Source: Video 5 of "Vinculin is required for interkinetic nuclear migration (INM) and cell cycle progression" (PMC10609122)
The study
The authors knock down vinculin with shRNA (shVCL), or inhibit myosin II with blebbistatin, in neural stem cells of the chick neural tube. They track nuclei in living slices to test what these treatments do to nuclear movement along the apicobasal axis.

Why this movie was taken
It is a control, with shControl and the solvent DMSO. Embryos were electroporated at stage HH12 with shControl plus membrane-GFP (green, outline of transfected cells) and H2B-RFP (magenta, nuclei). After 8–10 h, the transfected areas were cut into 250 µm slices and cultured. Confocal images were taken every 5 min (40× objective). Single panel; printed labels put apical at left and basal at right. The printed clock runs from 00:00 to 04:10, read as h:min from the 5 min interval. A white line marks the trajectory of one recorded cell. No scale bar is visible.

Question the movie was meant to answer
How does the nucleus of a control cell move along the apicobasal axis over time, in what direction, how fast and how directly?

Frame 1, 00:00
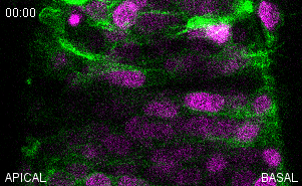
The chick neural tube wall is a pseudostratified epithelium: each neural stem cell is a thin column spanning from the apical (lumen) surface to the basal surface, with its nucleus bulging at one level. Membrane-GFP shows this build, with slender processes running along the apicobasal axis and a nearly continuous membrane layer at the basal edge, probably packed basal endfeet.

In this tissue, nuclei are known to move with the cell cycle: S phase occurs basally, nuclei travel apically in G2, mitosis takes place at the lumen, and daughter nuclei return basally. Microtubule motors, actomyosin and crowding by neighbours are all candidate drivers. Vinculin links actin to adhesions, so it could affect how force reaches the nucleus; this control, with vinculin and myosin II left intact, sets the normal direction, speed and directness.

At the start, H2B-RFP nuclei occupy many depths, as expected of unsynchronised cells, and several sit in the basal half or against the basal edge. Many are ovals stretched along the apicobasal axis, fitting confinement in narrow columns. One small, compact, intensely labelled body near the apical side could be condensed mitotic chromatin or a dying cell's pyknotic nucleus. A single frame cannot show which nuclei are moving, and no trajectory is drawn yet.

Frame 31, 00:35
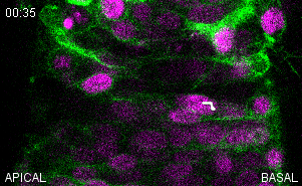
Nuclei are moving in both directions within the same stretch of epithelium. The tracked nucleus, in the basal half, shifts basally by about a fifth of its length in the first 10–15 min, then slips back apically by about a third of a length, so that it ends slightly apical of where it began and apical of its track's end. Its net displacement is well under one nuclear length.

Its apical-side neighbour advances basally at a steady pace and squeezes alongside it. The tracked nucleus may therefore be yielding to crowding as well as to forces from its own cytoskeleton, though the movie cannot separate these.

A strongly labelled nucleus nearer the lumen makes a quick apical run in the first 10–15 min, then stalls short of the surface, drifts back a little and becomes plumper. Such a burst fits G2 apical migration, but no cell-cycle marker confirms that.

The compact apical body stays small and dense without visibly dividing, which favours a pyknotic remnant over mitosis. A dimmer, irregular chromatin mass beside it could be another fragment or simply a neighbouring cell's nucleus.

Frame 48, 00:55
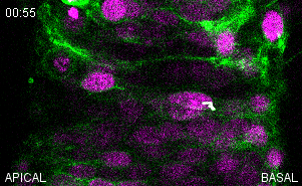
The tracked nucleus is in a pause. It holds its depth in the basal half, shifting by only a fraction of its length and slipping slightly apically at the end, so its track folds back on itself. Its neighbour has also stopped advancing and stays alongside it, so the steady approach noted earlier did not become a sustained push. Two nuclei sharing one level probably have little room to move, but low motor activity would look the same. The strongly labelled nucleus nearer the lumen remains stalled too.

Close to the apical surface, one cell now shows a round membrane outline around clumped, ring-like chromatin. This fits rounding and condensation at mitotic entry, though no metaphase plate is visible.

At the basal edge, a rounded membrane bulge quickly gives way to a flatter border while nearby nuclei barely move. An endfoot may have remodelled, or the bulge may have left the focal plane.

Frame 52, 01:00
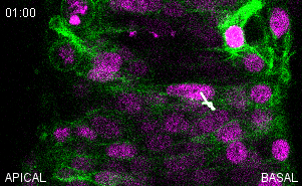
The tracked nucleus is still paused along the apicobasal axis. Its track takes its largest step here, but that step runs mostly sideways, across the columns, and nuclei at the basal edge and the rounded apical cell shift the same way. The slice therefore probably drifted, and because many nuclei and processes change together the focal plane seems to have moved too. Measured against its neighbours, the nucleus barely advances and at most slips slightly apically. It looks slimmer and its neighbour is hard to resolve, but this is not evidence that crowding was relieved.

The rounded cell near the lumen keeps its round membrane outline, and its chromatin now looks clumped rather than ring-like. This strengthens the reading of mitotic entry, still without a clear metaphase plate. A second rounded cell, with clumped, horseshoe-shaped chromatin, is now in view beside the compact body that has been there since the start. Its chromatin is dimmer and larger than that body and separate from it, so the cell may be entering mitosis next to older debris, although it could also be dying. Two small nuclei lie close together near the lumen, but no division was seen to produce them.

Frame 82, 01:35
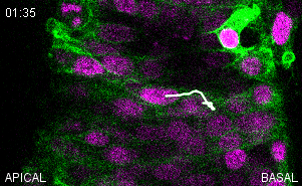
The tracked nucleus leaves its pause and moves apically. It barely changes depth until 01:10, then covers about four-fifths of a nuclear length in 25 min, some two-thirds of it by 01:25, with a brief stall before a last step at 01:35. Basal-edge nuclei hold position, so this is movement within the column rather than drift. The nucleus travels slim and elongated, then shortens as its rear catches up, and a dimmer nucleus is left basal to it. Direction and persistence fit G2 apical migration, probably by motors or actomyosin. Room opened by neighbours could also help.

Nearer the lumen, the "plump" stalled nucleus resolves into two, so its plumpness was probably overlap. One advances apically while the other stays or slips slightly basally. One of the small nuclei near the lumen moves basally, perhaps as a returning daughter.

The first rounded cell fades without visible chromosome separation, probably leaving focus. In the second, the chromatin changes from a horseshoe to a broad mass at 01:20 and a narrow bar at 01:35, with the compact body lying apart from it throughout much of this time. This fits chromosomes gathering into a plate, so mitosis beside a dead-cell remnant is now more likely than death of this cell.

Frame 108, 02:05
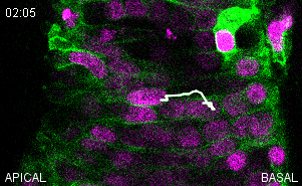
The tracked nucleus moves apically in steps: after its run it holds depth for about 15 min, then resumes around 01:50–02:05, gaining about a third of a nuclear length. The pause does not erase its earlier gain, consistent with continued net apical transport that stalls at times, though G2 remains an inference.

As it restarts, a nucleus in a neighbouring column shifts basally, and the two end side by side, travelling in opposite directions. Their coincident movement could reflect exchange of space, but each cell's own cytoskeleton could equally drive it.

Nearer the lumen, a nucleus keeps its depth but is abruptly elongated and curved at 02:05, probably squeezed by neighbours or caught in another plane. In the second rounded cell, the chromatin is a broad disc at 01:40 and a thin bar at 01:45, as a metaphase plate would look face-on and then edge-on. The bar dims by 01:50, and a smaller, ring-like mass appears at 01:55. This could be mitotic exit with the sister out of plane, or loss of focus, as no sister separation is seen. The compact body persists beside it and is probably older debris.

At the basal edge, a strongly labelled nucleus bends and narrows into a lobed shape as its cell's membrane tapers along the surface, perhaps a cell crawling there.

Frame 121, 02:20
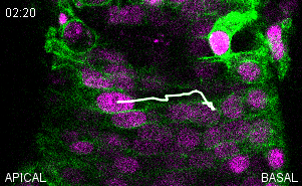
The tracked nucleus makes its fastest, straightest run so far, covering about four-fifths of a nuclear length apically in 15 min, most of it in the last 10. Basal nuclei shift only slightly sideways, so drift does not explain it. The nucleus shortens and broadens slightly as it moves, suggesting less lateral squeezing. Sustained speed fits directed G2 transport, by motors or actomyosin.

Its close neighbour, earlier seen moving basally, now also moves apically but more slowly and is overtaken. This weakens the idea that the two were exchanging space; shared local flow could add to the run.

Nearer the lumen, the curved nucleus straightens and shortens as its apical end draws back, so its bend was transient. A small nucleus appears to move quickly apically, then slow within a large, round membrane outline. Its mostly diffuse chromatin has one bright clump, so this may be pre-mitotic rounding. The compact body lies outside that outline, as expected of separate debris, and the dim chromatin beside it has faded from view.

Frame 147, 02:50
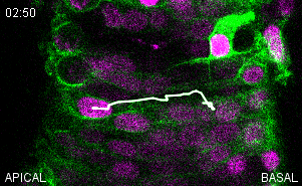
The tracked nucleus keeps travelling apically but more slowly, covering about half a nuclear length in 30 min. It steps forward, nearly holds, advances steadily from about 02:30 to 02:45, then slips slightly basally. The drawn track lags and then jumps at 02:45, exaggerating a smoother advance. Basal nuclei barely move, so this is not drift. The nucleus is still oval and short of the lumen; the slowing may reflect crowding or a pulsed drive.

Its neighbour now holds or edges basally and the two separate, so the shared flow proposed earlier cannot explain this advance.

Near the lumen, the rounded cell's diffuse chromatin gathers into a clumped bar by 02:30, narrowest at 02:35, then spreads into a rounder mass at 02:40 and is largely lost from view by 02:50. This fits a plate or late prometaphase chromosomes turning from edge-on toward face-on, so the cell is probably in mitosis, though no sister separation appears and a focus shift could contribute. Beside it, a second cell progressively shows a round apical outline with only faint chromatin, while a nearby apical nucleus fades. This could be premitotic rounding, with that nucleus out of focus, but the link is a guess.

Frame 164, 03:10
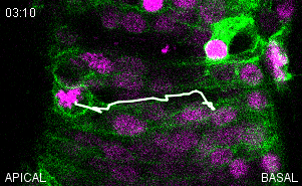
The tracked cell reaches the apical surface and enters mitosis, the strongest support yet that its journey was G2 apical migration. Its nucleus first holds depth, even slipping slightly basally, until 02:55, while its H2B-RFP turns coarser and its outline angular, as expected of chromatin condensing. By 03:00 the smooth oval has become bright, ragged clumps, suggesting nuclear envelope breakdown, although no envelope marker confirms it. The chromatin makes its largest apical step then and smaller ones afterward; compaction exaggerates some of this, but its basal-side neighbour stays behind.

By 03:05 the membrane forms a round outline around an off-centre chromatin mass, which is V-shaped at 03:10. This fits prometaphase, with chromosomes not yet aligned or separated. In other cells, rounding relies on cortical actomyosin and osmotic pressure.

The adjacent rounded cell still shows only faint chromatin. The nucleus just basal to it looks brighter and more granular at 03:10, from either early condensation or a focus change.

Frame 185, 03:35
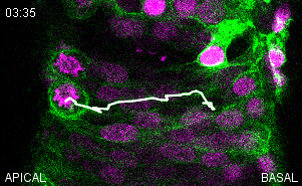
The tracked cell stays in mitosis at the apical surface, about 35 min after its chromatin first looked clumped, with no sister separation. Its membrane forms a fuller, rounder outline, while the H2B-RFP mass goes from irregular clumps to a round mass at 03:25, a compact bar along the apicobasal axis at 03:30, then a broad, ragged disc at 03:35. This fits chromosomes gathering into a plate that rotates between edge-on and face-on views, as spindles do in other neuroepithelia, but late prometaphase tumbling or a focus change could look similar. The track's small steps now follow these chromatin rearrangements, not nuclear migration.

The granular nucleus in the neighbouring column was indeed condensing: it moves most of a nuclear length apically, largely by 03:20, already clumped at 03:15, and ends in a round outline as a second mitotic figure. The nearly empty outline probably belongs to a third cell. At 03:15 the condensed chromatin lies outside it, in a separate compartment, while the empty outline flattens between the two mitotic cells, narrows to a sliver at 03:20 and is almost gone by 03:25. The two rounding cells may have squeezed it aside, or it may have left the focal plane.

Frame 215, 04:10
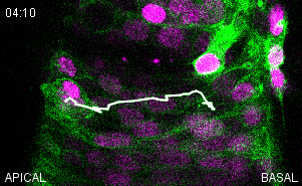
The tracked cell appears to leave mitosis at the apical surface, though chromosome separation is not seen directly. Its H2B-RFP is still a ragged rosette at 03:40, fluctuates through 03:50, then becomes a smaller, off-centre mass by 04:00, when the large round membrane outline gives way to a smaller one with diffuse membrane signal beside it. By 04:10 the chromatin is a smooth, compact oval and the cell is no longer round. This fits telophase, with the sister probably out of plane, but a focus shift could contribute.

The neighbouring mitotic cell follows a similar course: a narrow, plate-like bar at 03:40, an elongated, two-lobed mass at 03:50, then a small oval by 04:10. The lobes could be separating sisters, but two sets are never clearly resolved.

The trajectory is unchanged, so it captures only the apical journey: an hour of near-stasis, then about two hours of largely directed, stop-and-go migration into mitosis. No basal return is visible yet.

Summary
Neural stem cells in this epithelium span its full depth and shuttle their nuclei along the apicobasal axis; mitosis is known to occur at the lumen. With vinculin and myosin II undisturbed, the tracked nucleus lingered in the basal half until about 01:10, making only small movements in both directions. It then travelled apically in bursts: to 01:35, a pause, a fast run at 02:05–02:20, a slower phase to 02:55, and a final quick step to the surface as its chromatin condensed. At 03:00–03:10 its chromatin clumped and its cell rounded at the apical surface, so the journey was very probably G2 migration. It passed through a probable plate stage around 03:30 and appeared to leave mitosis by 04:10, although sister separation was not resolved. An adjacent cell condensed, moved apically and rounded shortly afterward, and two other apical cells showed plate-like chromatin earlier (01:35–01:45 and 02:30–02:35). Other nuclei paused or moved basally meanwhile, so movement was individual rather than carried by whole-tissue flow. Motors, actomyosin and crowding remain possible drivers.

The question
The tracked control nucleus moves basal-to-apical and arrives in time for mitosis. After about 70 min of near-stasis it covers roughly three nuclear lengths, or half the thickness of the epithelium, in two hours: about 1.5 lengths per hour. Its two fastest phases, 02:10–02:20 and 02:55–03:05, each cover about 0.7 length in 10 min, near four per hour, although compaction exaggerates the second. Its path is nearly straight, with pauses and small reversals that add only about a fifth to the distance along the axis; the sideways step at 01:00 is probably drift. The comparison of 01:00, 02:05 and 03:10 shows this best, and 04:10 shows the complete track. The movie answers direction and directness clearly for this cell, but speed only partly, because no scale bar is visible. One control cell cannot show variability or vinculin's role.

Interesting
1. Two neighbouring cells enter mitosis within about 15 minutes, and a nearly empty round outline between them flattens at 03:15 and is almost gone by 03:25. The pair could be sister cells, and their rounding could squeeze a third cell aside, but that cell could also simply leave the focal plane. Confidence is moderate for the timing, low for the cause. Sparse clonal labelling, a cell-cycle reporter and z-stacks would test this.

2. Strongly labelled cells lie along the basal edge, where one nucleus bends by 02:05 and several line up by 04:10. They may be newborn neurons or migrating cells rather than cycling progenitors. Confidence is moderate that their behaviour differs, low for identity. Fixing after imaging and staining for Sox2, HuC/D and a neural crest marker would help.

3. Small, intense H2B-RFP bodies persist midway through the epithelium from 01:00 to 04:10. They could be apoptotic debris, perhaps engulfed by neighbours, and electroporation or slicing may have caused it. Confidence is moderate for debris, low for engulfment. A live caspase reporter, a phagosome marker and unsliced embryos would test this.

